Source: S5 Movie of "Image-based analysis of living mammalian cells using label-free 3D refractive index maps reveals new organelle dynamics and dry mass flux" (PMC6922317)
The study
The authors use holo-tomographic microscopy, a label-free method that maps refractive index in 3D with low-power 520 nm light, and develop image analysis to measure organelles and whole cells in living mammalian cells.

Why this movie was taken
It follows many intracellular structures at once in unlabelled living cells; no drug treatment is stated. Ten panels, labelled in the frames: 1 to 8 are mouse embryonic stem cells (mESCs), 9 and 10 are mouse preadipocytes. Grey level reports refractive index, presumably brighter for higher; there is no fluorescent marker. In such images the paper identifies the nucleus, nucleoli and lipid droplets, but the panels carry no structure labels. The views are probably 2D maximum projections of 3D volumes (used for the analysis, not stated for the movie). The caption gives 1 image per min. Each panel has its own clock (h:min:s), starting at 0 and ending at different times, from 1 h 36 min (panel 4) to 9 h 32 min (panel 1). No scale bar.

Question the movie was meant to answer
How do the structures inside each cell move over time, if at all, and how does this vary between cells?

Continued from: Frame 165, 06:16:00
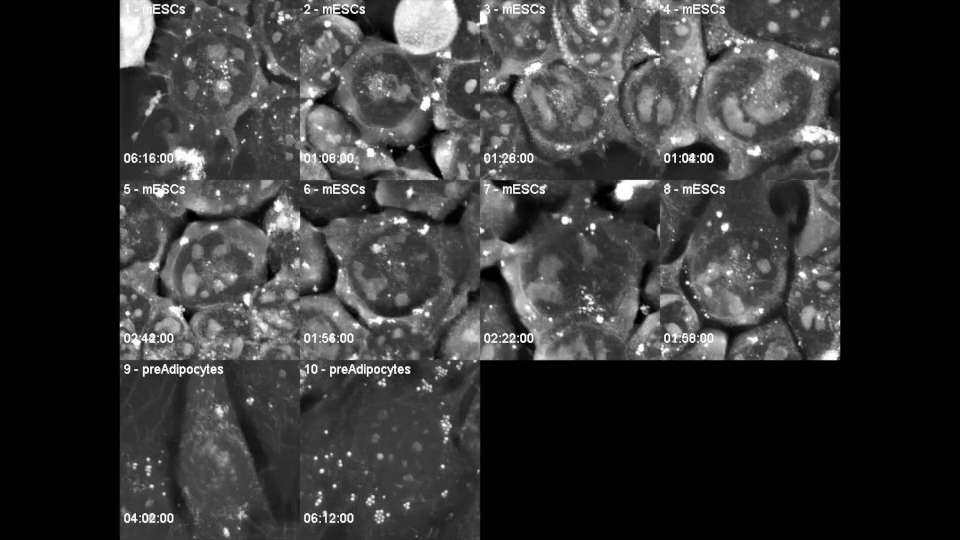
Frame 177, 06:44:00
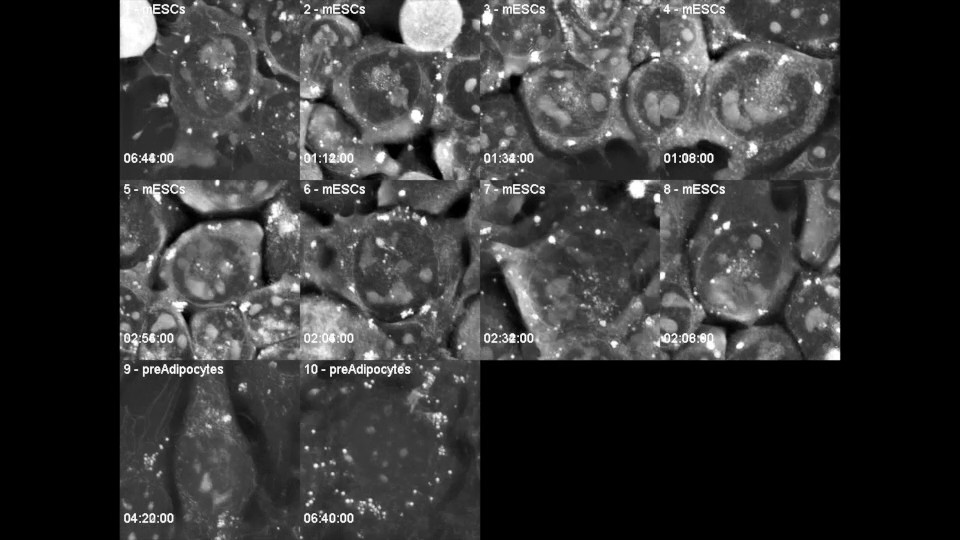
Preadipocyte 9's nucleus turns while the cell body around it narrows. Between about 4:03 and 4:21 its brightest nucleoli move together from the top of the nucleus down the left side, over 90 degrees counterclockwise, as the nuclear region rounds and bulges below a narrowing neck. Granules concentrate above and below it, probably as edge contraction squeezes cytoplasm aside; they do not circulate with the nucleoli.

In panel 6 the nucleus also turns on counterclockwise, and droplets now travel along its lower and upper margins in the same sense, so much of the cell's content circulates. The cell gradually fills the gap on its left within about 10 min, probably by actin-driven protrusion. In panel 7, the left-hand gap widens and the nucleoli continue counterclockwise, the upper one tilting over to the left; at 2:30 to 2:32 the field jumps and two moments overlap, so the scattered granules seen there do not report spreading.

Panel 1's nucleoli have been creeping counterclockwise too, about 40 degrees over the past hour and a half, much slower than the others.

Preadipocyte 10's scattered droplets line the nuclear margin by about 6:34, then bunch below and on one flank. The nucleus probably acts as an obstacle around which motors move them. Panel 1's dense body leaves within 6 min, supporting loose debris.

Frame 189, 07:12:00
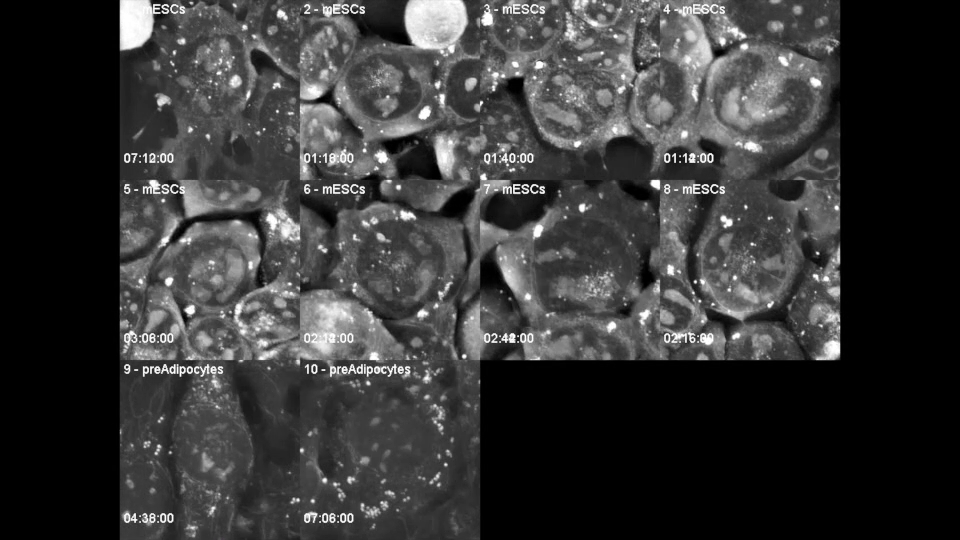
Whole-cell circulation is now clearest in panel 5. Between about 2:53 and 3:05 its nucleoli turn some 40 degrees counterclockwise, and bright droplets outside the nucleus move along the cell's rim in the same sense. Panel 6 does the same: its long nucleolus passes along the bottom toward the right as droplet groups move ahead of and behind it. Motors turning the nucleus and a cytoplasm dragged with it, or circulation of both by a shared cytoskeletal flow, would fit. Panel 8's nucleus turns a further 50 degrees, but its large droplets barely move, so coupling varies between cells.

In panel 7 a thin upper-left nucleolar bar lies above a broad lower band by 2:38, the next positions of the turning nucleoli, and then changes little for several minutes. The granules stay low.

Preadipocyte 9 reverses its narrowing: the neck above its nucleus widens over 18 min and granules disperse away from the nucleus, probably as contraction eases.

Panel 4's separate nucleoli form a long curved band within about 6 min, suggesting tilt and overlap in projection, although contact or reshaping is possible. In panel 3 a rounded gap deepens beneath the cell, while its oblique nucleolar bar largely persists.

Preadipocyte 10's droplets settle into an arc along the lower and one lateral nuclear margin as a gap opens on the opposite side.

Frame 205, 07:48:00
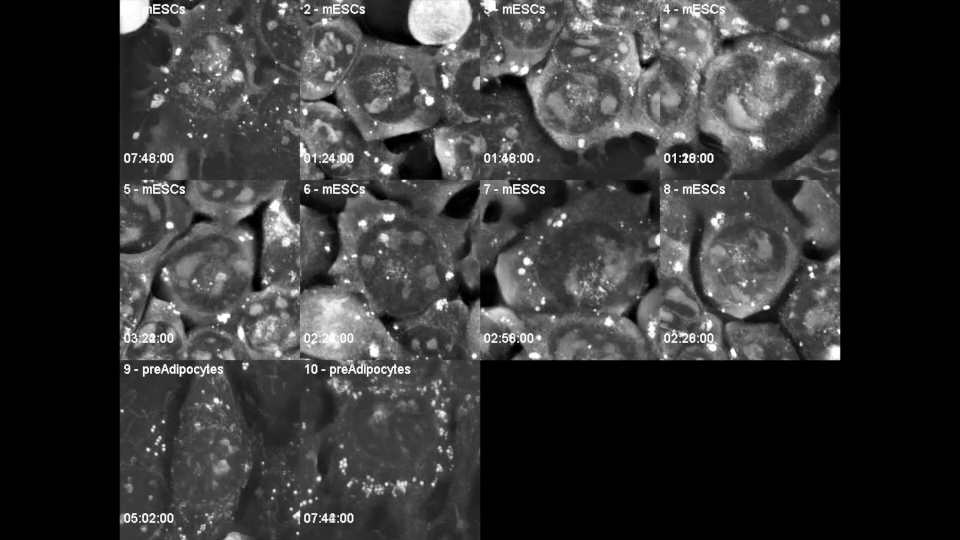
Nuclei turn in both directions now. Preadipocyte 9 has reversed: from about 4:40 its two bright nucleoli swing clockwise from the bottom, up the left side and over the top by about 5:00, keeping their pairing, roughly half a turn in some 20 min. Its neck stays broad, so the reversal does not follow from a change in cell shape. In panel 3, over about 8 min, the left nucleolus rises while the right one descends around the rounded outline, a clockwise sweep of about 20 degrees against its earlier direction; the left bar also thickens, suggesting some tilt.

In panel 7 the thin upper-left bar slides down the nuclear flank by about 2:50, then the lower band tips up on the opposite side, a counterclockwise turn of about 70 degrees. The fine granules stay low throughout, but bright droplets outside the nucleus drift round the upper left margin in the same sense as the nucleus. Only some organelles are carried along. Panels 5, 6 and 8 continue counterclockwise.

Panel 4's cell partly separates from its left neighbour within about 4 min, probably by edge contraction.

Preadipocyte 10's droplets scatter, then form a partial ring around the nucleus by 7:38, with the gap on its opposite side narrowing. Microtubule transport past a nuclear obstacle would explain this.

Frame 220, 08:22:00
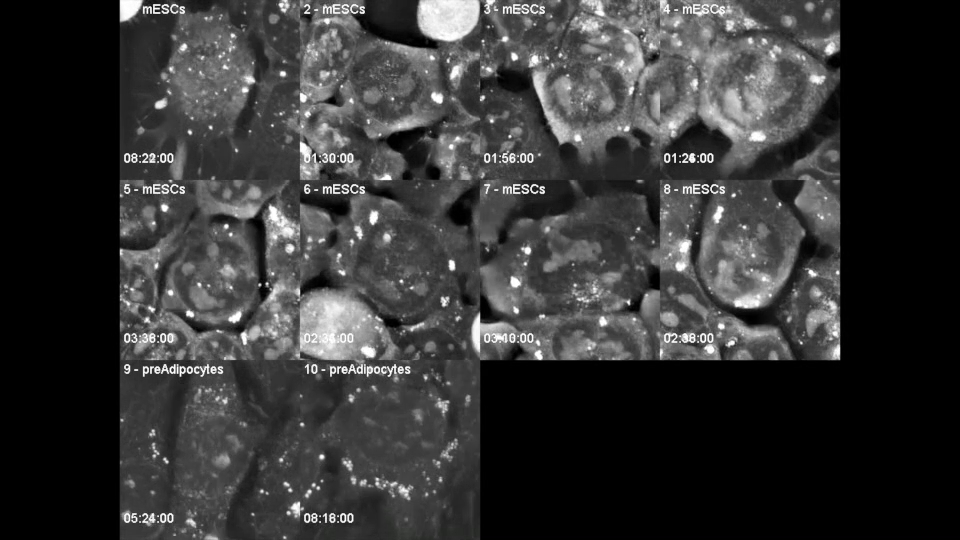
The panel 1 cell has probably begun mitosis. At 7:48 it was flat, with a traceable nucleus and nucleoli; the outline fades over roughly the next half hour, and by 8:22 the cell body is denser and rounder, with no nucleolus and bright granules scattered throughout. Nucleolar disassembly, nuclear envelope breakdown and cortical rounding would explain this, but no chromosomes are resolved, so a dying or thickened cell masking its nucleus remains possible.

Panel 7's counterclockwise turn continues more clearly. From about 3:00 to 3:10 the large nucleolus swings from an oblique bar on the right flank to a near-horizontal body at the top, and a smaller one appears low on the right. The granules stay low, so the nucleus still turns past them. In panel 3 the clockwise sweep has not continued: the round right nucleolus becomes an upright bar within minutes, suggesting tilt.

Preadipocyte 10's partial ring breaks into scattered groups, then reassembles into a lower row by 8:12, again reversible, transport-like clustering.

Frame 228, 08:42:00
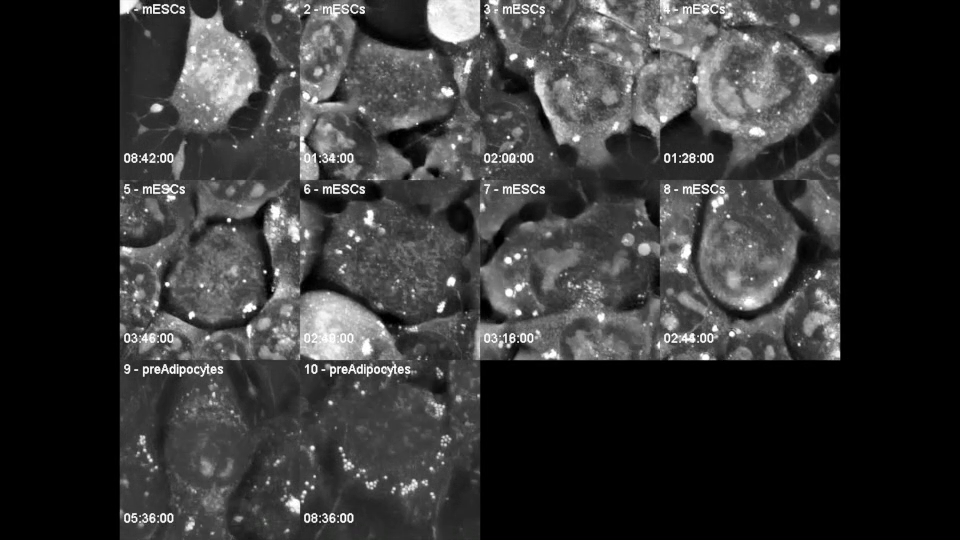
Nuclear disassembly, probably at mitotic entry, now seems to be under way in several stem cells. In panels 2, 5 and 6, nucleoli and nuclear outlines fade within about 4, 8 and 12 min, leaving a granular interior; panel 6 also gains fine, short threads, which could be condensing chromosomes or mitochondria. Neighbours in panels 2 and 5 keep sharp nucleoli, so blur alone is unlikely. CDK1 activity would normally shut down ribosomal transcription, dissolve nucleoli and open the envelope, letting both compartments mix.

Panel 1 strengthens its mitotic reading: the cell contracts, mainly after 8:34, into a dense, thicker body tethered by thin retraction fibres, as in cortical actomyosin rounding. No metaphase plate is visible, so its stage is uncertain.

Panel 7's nucleus keeps turning counterclockwise: the upper nucleolus moves left and down as the right one rises, past low-lying granules. Much of the earlier turning in panels 2, 5 and 6 may therefore have preceded division. Preadipocyte 10's droplets spread into an arc along the nuclear margin.

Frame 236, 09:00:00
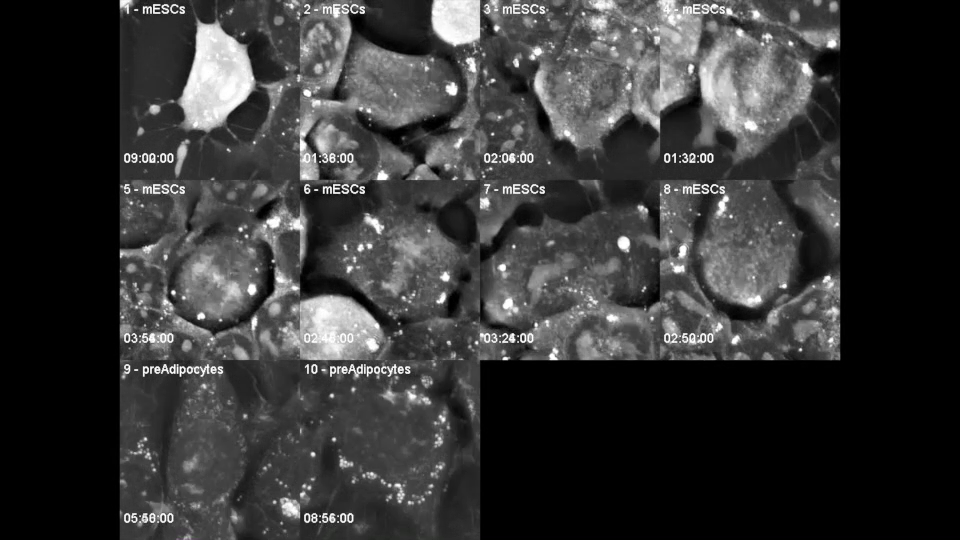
Mitosis is now well supported in panels 5 and 6, because their chromosomes appear to be gathering toward a metaphase plate. In panel 5, the granular interior forms a ring with a darker centre by about 3:50, then an oblique band by 3:56. A prometaphase rosette becoming a plate would look like this. In panel 6, scattered threads collect into a diffuse cloud, then an oblique band within several minutes, so those threads were probably chromosomes at least in part. Spindle microtubules, kinetochore motors and chromosome-arm forces would drive congression, while most droplets stay outside the bands.

Panel 8 loses its nucleoli and nuclear outline within about 6 min, probably entering mitosis; panel 3's nucleoli also fade. Panel 2 remains granular without a plate.

Panel 1 shrinks and grows denser, with smooth bright lobes inside that could be chromosome masses. Panels 5 and 6 have not rounded up this far, so they are no measure of what is normal. In another recording from this study, mESCs that round up become as compact and bright and then divide, so mitotic rounding explains panel 1 without invoking death, though no plate is resolved.

Panel 7 keeps its nucleoli as they shift, so it is still in interphase. Preadipocyte 10's droplet arc loosens.

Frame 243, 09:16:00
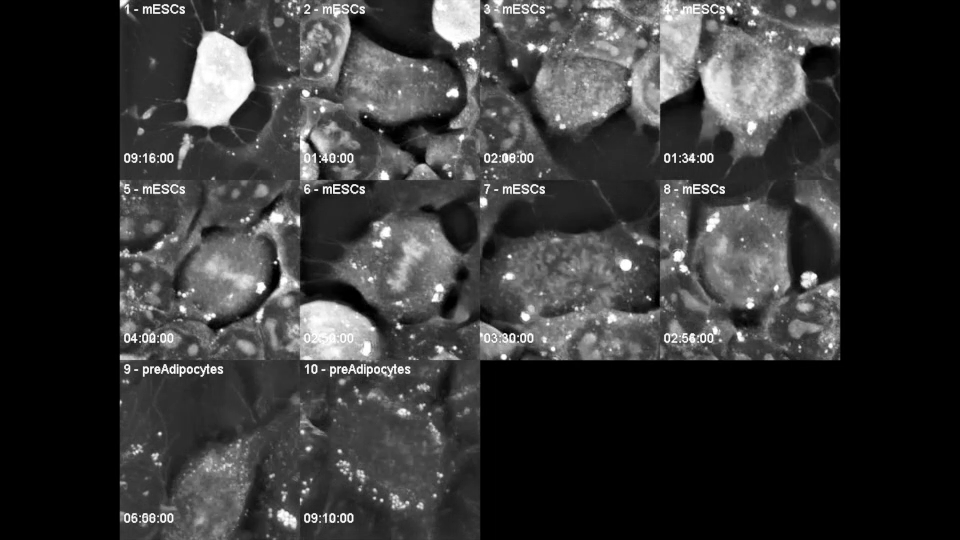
Panels 5 and 6 have probably reached metaphase: over roughly 2 to 4 min their diffuse bands sharpen into narrow plates. Opposed pulling on paired kinetochores, plus polar forces on chromosome arms, would align the chromosomes this way, while bright droplets stay mostly outside the central spindle region.

Panel 7's interphase has ended: its broad nucleoli disappear by about 3:28, and by 3:30 many short, irregular rods fill the former nuclear area, probably condensed chromosomes before alignment. Its nucleus was still turning about 10 min earlier, so rotation ran almost up to nuclear disassembly. In panel 8 the uniform interior separates into denser patches over about 6 min, as if chromosomes are starting to gather. Panel 2 stays granular without a plate. Panels 3 and 4 now draw in and brighten as their nucleoli blur, probably the start of rounding.

Preadipocyte 9's upper body draws down into a compact, granule-rich mass within about 10 min, leaving a thin process; a nucleolus is still visible as this begins at about 5:54 and is lost by 5:58. Mitotic rounding is likely, though simple retraction could contribute. Preadipocyte 10's nucleoli grow harder to trace, but its droplets still spare the central region. Panel 1 becomes denser still, as expected of continued rounding, although no plate can be seen.

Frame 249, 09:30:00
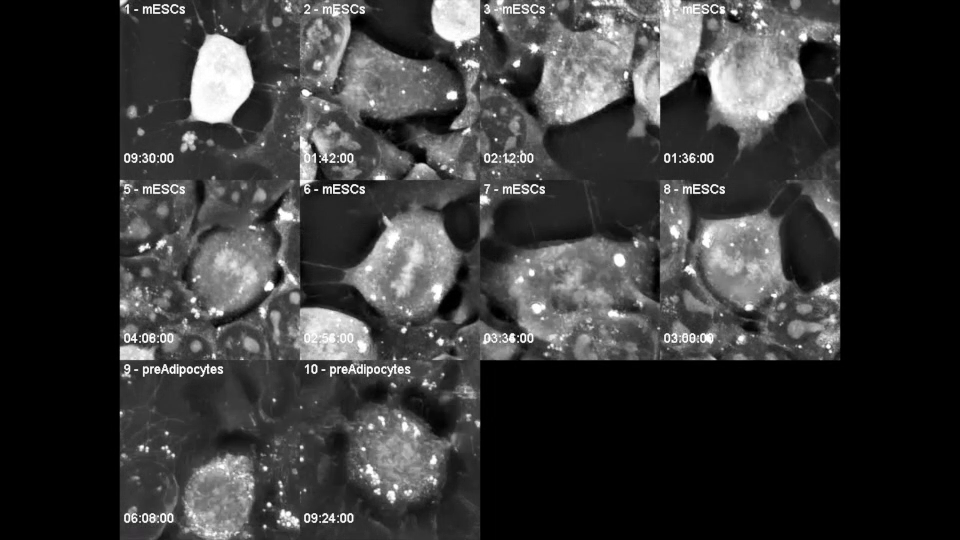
Preadipocyte 10 now rounds up, probably for mitosis. It is still flat at about 9:14, contracts most rapidly from 9:18 to 9:24, and becomes a compact body with short, thread-like structures in its centre, probably condensed chromosomes. Its droplets are drawn inward with the shrinking cell but stay mostly around this central region. Cortical actomyosin tension would produce this rounding. Preadipocyte 9 withdraws its remaining upper process by about 6:06 and packs granules around a clearer interior, strengthening its mitotic reading. Panels 3 and 4 also contract and become much denser, so they too appear to be rounding.

In panels 7 and 8, chromosomes gather: panel 7's scattered rods become central clumps within 6 min, and panel 8's patches merge into an irregular band, consistent with spindle-driven congression.

Panel 6's plate turns more upright yet stays single, as if metaphase continues while the spindle rotates. Panel 5's plate broadens without two sets separating, suggesting spindle tilt or incomplete alignment rather than anaphase. Panel 1 stays dense and lobed, probably rounded in mitosis, its outcome unresolved. Because the panel clocks differ, these near-simultaneous mitoses do not show synchrony between cells.

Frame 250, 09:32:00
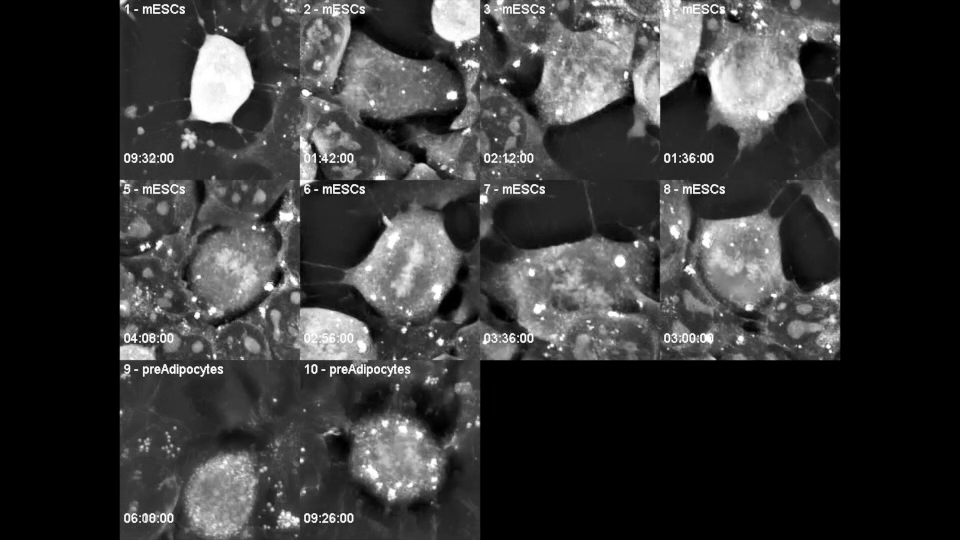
Preadipocyte 10 finishes most of its rounding in this last step. Within about 2 min its margin becomes smoother and more circular, and its droplets settle into a ring beneath the cell edge, around a centre where the thread-like structures now merge into a diffuse mass. Cortical tension would round the cell this way, while the forming spindle and chromosomes probably exclude droplets from the middle. The lost threads could reflect chromosome gathering or simply a thicker cell overlapping in projection. Preadipocyte 9 also becomes a smoother oval, but its granules now cover more of the interior.

Panel 5 keeps a broad, irregular oblique band and panel 6 a single plate, so neither shows anaphase. Panel 7's clumps and panel 8's band barely change, and panel 1 stays dense, its fate unresolved.

Most cells therefore end with nucleoli dispersed and, in several, chromosomes gathering. Because the panels reach this state on different clocks, the clips were probably chosen or cut to end near division.

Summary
Nuclei in these cells rotate, often for tens of minutes to hours, before the nucleus disassembles. Nucleoli move round together at similar spacing, so the whole nucleus turns. As viewed, panel 8 turns counterclockwise by more than one and a half turns between about 0:30 and 2:20, at roughly 5 degrees per minute. Panels 5, 6 and 7 each complete about one turn or more in the same sense; panel 3 about half a turn, then a little back; panel 4 about a quarter. Panel 2 turns clockwise by over half a turn, and panel 1 creeps about 90 degrees over some 4 h. Preadipocyte nuclei reverse: panel 10 swings back and forth by up to about 100 degrees, and panel 9 turns counterclockwise, then clockwise after 4:40.

Organelles partly follow. In panels 4, 5, 6 and 7 droplets circulate in the nucleus's direction, usually by less, whereas panel 7's fine granules and panel 8's large droplets stay put. Droplets in panel 10 also cluster and scatter repeatedly. Cell borders open and close within minutes.

Near each clip's end, nucleoli and nuclear outlines fade and many cells round up, probably because mitotic kinases dissolve nucleoli, open the envelope and raise cortical tension. Chromosomes form a plate in panel 6 and a broader band in panel 5, and gather in 7 and 8. No anaphase is seen.

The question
Largely answered. Structures move in two ways: a shared rotation of the nucleus, partly carrying droplets, and separate transport and edge remodelling. The rotation differs between cells in direction, speed, persistence and reversals. Compare one nucleolus in panel 7 at 2:02, 2:20, 2:48 and 3:18 (a full circuit), panel 8 at 0:32, 0:52, 1:08 and 1:28, or panel 10 at 1:08 and 1:56. Panel 4 best shows nucleoli and organelles turning together, at 0:24, 0:36 and 0:50. Projection hides depth, so added tilt and nucleolar reshaping cannot be excluded, and angles in panel 9 are approximate. Some sudden changes, including those in panel 7 at about 1:15, 1:56, 2:12 and 2:31, are jumps of the recorded field or overlays of two moments. The movie does not show what drives the rotation.

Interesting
1. Every central cell that turns goes on to lose its nucleoli, and panel 7's nucleus turns until about 10 min before this. In other cells, dynein is recruited to nuclear pores specifically in G2 (PMC2850381), so rotation could reflect late-G2 pull on the envelope; but the clips were probably chosen to end at division, and panel 10 turns hours earlier. Confidence: high for rotation, low for a G2 link. Test: track nucleoli in 3D with a cell-cycle reporter, against non-dividing cells, with dynein or CDK1 inhibition or LINC disruption.

2. Droplets follow the nucleus in some cells and not others. A nucleus spun by motors could drag nearby cytoplasm, or a circulating cytoskeleton could carry both. Confidence: high for partial coupling, low for cause. Test: image microtubules, actin and centrosomes with droplets, and perturb each network.

3. Panel 1 loses its nucleus, then shrinks by about 40% in area and becomes very dense for about an hour. Rounded mESCs in another recording from this study look similar and divide about 45 to 100 min after rounding, so mitotic rounding is likelier than death. Confidence: high for densification, moderate for mitosis. Test: follow the cell longer, with DNA and caspase reporters.

